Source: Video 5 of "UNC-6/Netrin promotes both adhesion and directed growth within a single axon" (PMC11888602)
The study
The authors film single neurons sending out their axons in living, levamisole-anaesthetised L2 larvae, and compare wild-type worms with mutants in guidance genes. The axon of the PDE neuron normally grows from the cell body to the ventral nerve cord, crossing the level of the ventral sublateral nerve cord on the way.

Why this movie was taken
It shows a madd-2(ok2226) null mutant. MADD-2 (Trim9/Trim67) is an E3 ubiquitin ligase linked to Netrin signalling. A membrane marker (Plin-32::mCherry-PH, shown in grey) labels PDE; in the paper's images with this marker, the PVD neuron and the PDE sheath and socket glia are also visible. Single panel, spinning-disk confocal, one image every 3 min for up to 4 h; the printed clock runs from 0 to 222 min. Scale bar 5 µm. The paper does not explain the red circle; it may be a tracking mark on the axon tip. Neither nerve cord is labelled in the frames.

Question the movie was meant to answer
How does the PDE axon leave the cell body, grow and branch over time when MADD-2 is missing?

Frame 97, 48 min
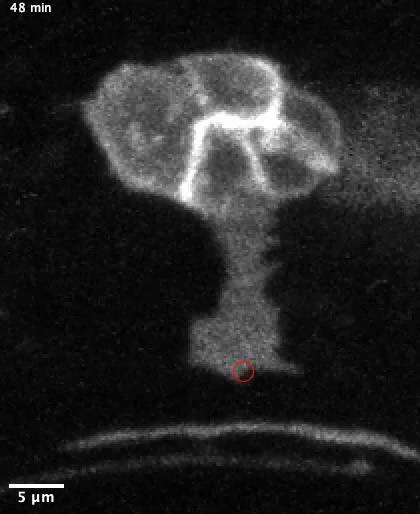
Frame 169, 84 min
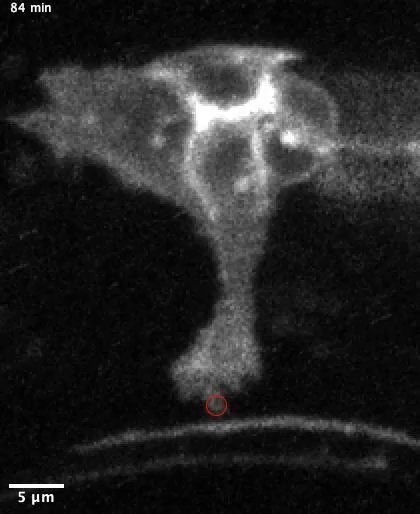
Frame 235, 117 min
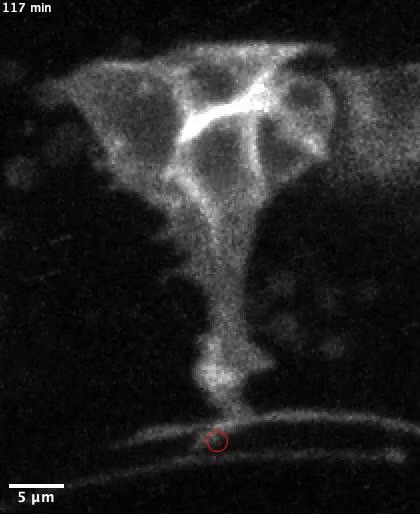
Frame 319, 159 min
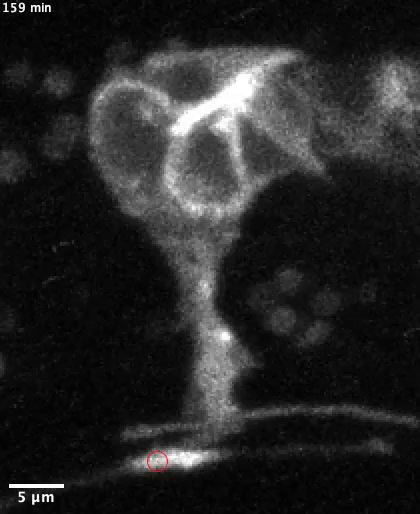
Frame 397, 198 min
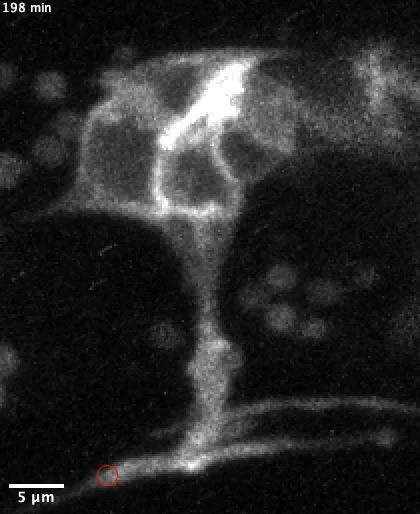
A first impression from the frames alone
Growth cone spreads at the intermediate level, makes no lasting arms, and is absorbed into the shaft. Frames: the tip stops at about 39-42 min and widens to about 11 µm near 54 min with ragged lobes. It stays put while one thin protrusion leaves it after about 96 min, and by 222 min it is a smooth shaft with one small lobe. The study's wild-type movie shows two persistent arms at the corresponding level. Inference: without MADD-2, lateral protrusion starts but is not converted into stable adhesion, so spreading and consolidation would be separable steps. Later turning and probable branching at the farther track suggest the defect depends on the track, not on branching in general. One animal per genotype; the cord is unlabelled.

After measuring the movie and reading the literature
Mutant growth cone spreads, then draws in
In the one film of a worm lacking MADD-2, the growing axon tip spread sideways at its halfway stop and drew much of the spread back in before it settled at its final target; whether the missing gene caused this is untested, and a similar spread-then-collapse is already described for the fly version of the gene.

What could not be tested comes first. There is one madd-2 film and one wild-type film panel, the latter ending at 114 min, before pruning; neither cord is labelled, and adhesion is not imaged. So the cause of what is seen here is untested.

The PDE axon pauses halfway to the ventral cord and spreads sideways. In wild type this spread becomes a transient collateral branch that is pruned once the axon settles at the cord. The first reader proposed that without MADD-2 the spread begins but is not consolidated.

In this 1 of 1 madd-2 film the spreading and narrowing are real. Width rises from 4.9 to 11.5 µm between 36 and 42 min, stays near 8-11 µm for about an hour, and averages 5.7 µm after 123 min; three thresholds agree. The left lobe draws in; the right one grows, then persists as a bump. The cone does not dim. The tip slows but does not stop, and a first protrusion crosses the upper track at 84-87 min, not after 96.

A bare shaft at 222 min proves nothing, since wild-type axons are pruned too. The fair comparison is timing. In the one wild-type panel, arms still measure about 13-15 µm at 90-114 min at lower thresholds, although at the highest threshold they do not grow. In the mutant, narrowing is nearly complete before the lower track lights up at 129-141 min. Pointing the other way, most of the fall in total width follows contact with the upper track, and of two other wild types in the figures one keeps its arms at 108 min and one shortens them by 78 min, both by eye. Premature loss and normal pruning cannot be separated.

The paper already concludes that MADD-2 serves adhesion and not directional growth: about half of madd-2 axons (n = 11) stabilise at first contact, and branch direction is normal. It also finds reduced stabilisation at the ventral cord, which contradicts a defect confined to the intermediate track. The filmed axon looks mild, as it neither retracts nor fails to reach the cord.

Separation of spreading from consolidation is in print for the fly homologue: Trim9-null tips expand in about 90% of cells and then collapse in 82%, and the source paper cites that study.

What remains is small and rests on one cell: part of the spread is lost while the trunk holds its place. I did not find that measured in the paper. Timing arm loss against cord anchoring in the authors' existing films would test it.

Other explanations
(a) Normal pruning, about 35%. For: the paper says wild-type collateral arms are transient and pruned after the axon stabilises at the cord, so the bare shaft at 222 min is expected in wild type; most of the fall in total width follows contact with the upper track at 84-87 min; one of the wild types in the figures shortens its arms by 78 min. Against: the left lobe starts shrinking at 78-81 min and narrowing is nearly complete before the lower-track foothold at 129-141 min.
(b) Variation between animals or lobes, unrelated to MADD-2, about 17%. For: n = 1 per genotype in film; left and right lobes of the same cone behave differently. Against: the paper's group difference in Fig. 4B, which scores retraction, not this lobe loss.
(c) Masking by the PVD axon, tilt or focus, about 3%. The paper says the PVD axon follows the PDE axon, which could smooth or thicken the shaft; it does not move a lobe edge inward, and cone signal did not fall.
(d) The first reader's idea that the defect depends on the track: contradicted. Ventral-cord stabilisation is also reduced in madd-2 (Fig. 4H).

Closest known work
Nearest, opened: PMC5108592 (Akin and Zipursky 2016), section 'Trim9 is required to consolidate tip expansion'. Fly R8 tips lacking Trim9 reach and expand at the target, then collapse; fra-null tips never expand. Same: Trim9 family, live imaging, spreading separated from consolidation. Differs: a fly eye neuron at its target layer, not a worm axon at a waypoint; nearly all those tips finally retract, whereas this axon stays and grows on.
PMC11888602 (source, opened): same mutant; reports retraction and poor stabilisation; no spread width that I found.
Listings only, not opened: PMC8714070 (branches from lamellipodia or growth-cone splitting collapse soon, filopodial ones persist; no MADD-2), PMC6002264 (class I TRIM proteins in netrin branching and guidance), PMC11760026 (UNC-6 roles in worm axons).
Hao 2010, Alexander 2010 and Winkle 2014 were not returned by the searches and not read.
Left as new: only gradual, one-sided lobe loss while the trunk stays in place, seen in 1 animal.

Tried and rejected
Controls opened but not usable for width: Video 2 (unc-40) grows posteriorly, then makes long arms at a ventral level that are kept to 174 min, so loss of the netrin receptor did not remove arms there, which does not favour a simple adhesion account; Video 3 (slt-1) reaches the level only near the end, beside an existing process; Videos 4 and 6 show no comparable pause. Bleaching and threshold choice rejected as causes of the narrowing in the mutant. Final absence of arms rejected as evidence of a defect, because wild-type arms are pruned too. Track-specific defect rejected (Fig. 4H).

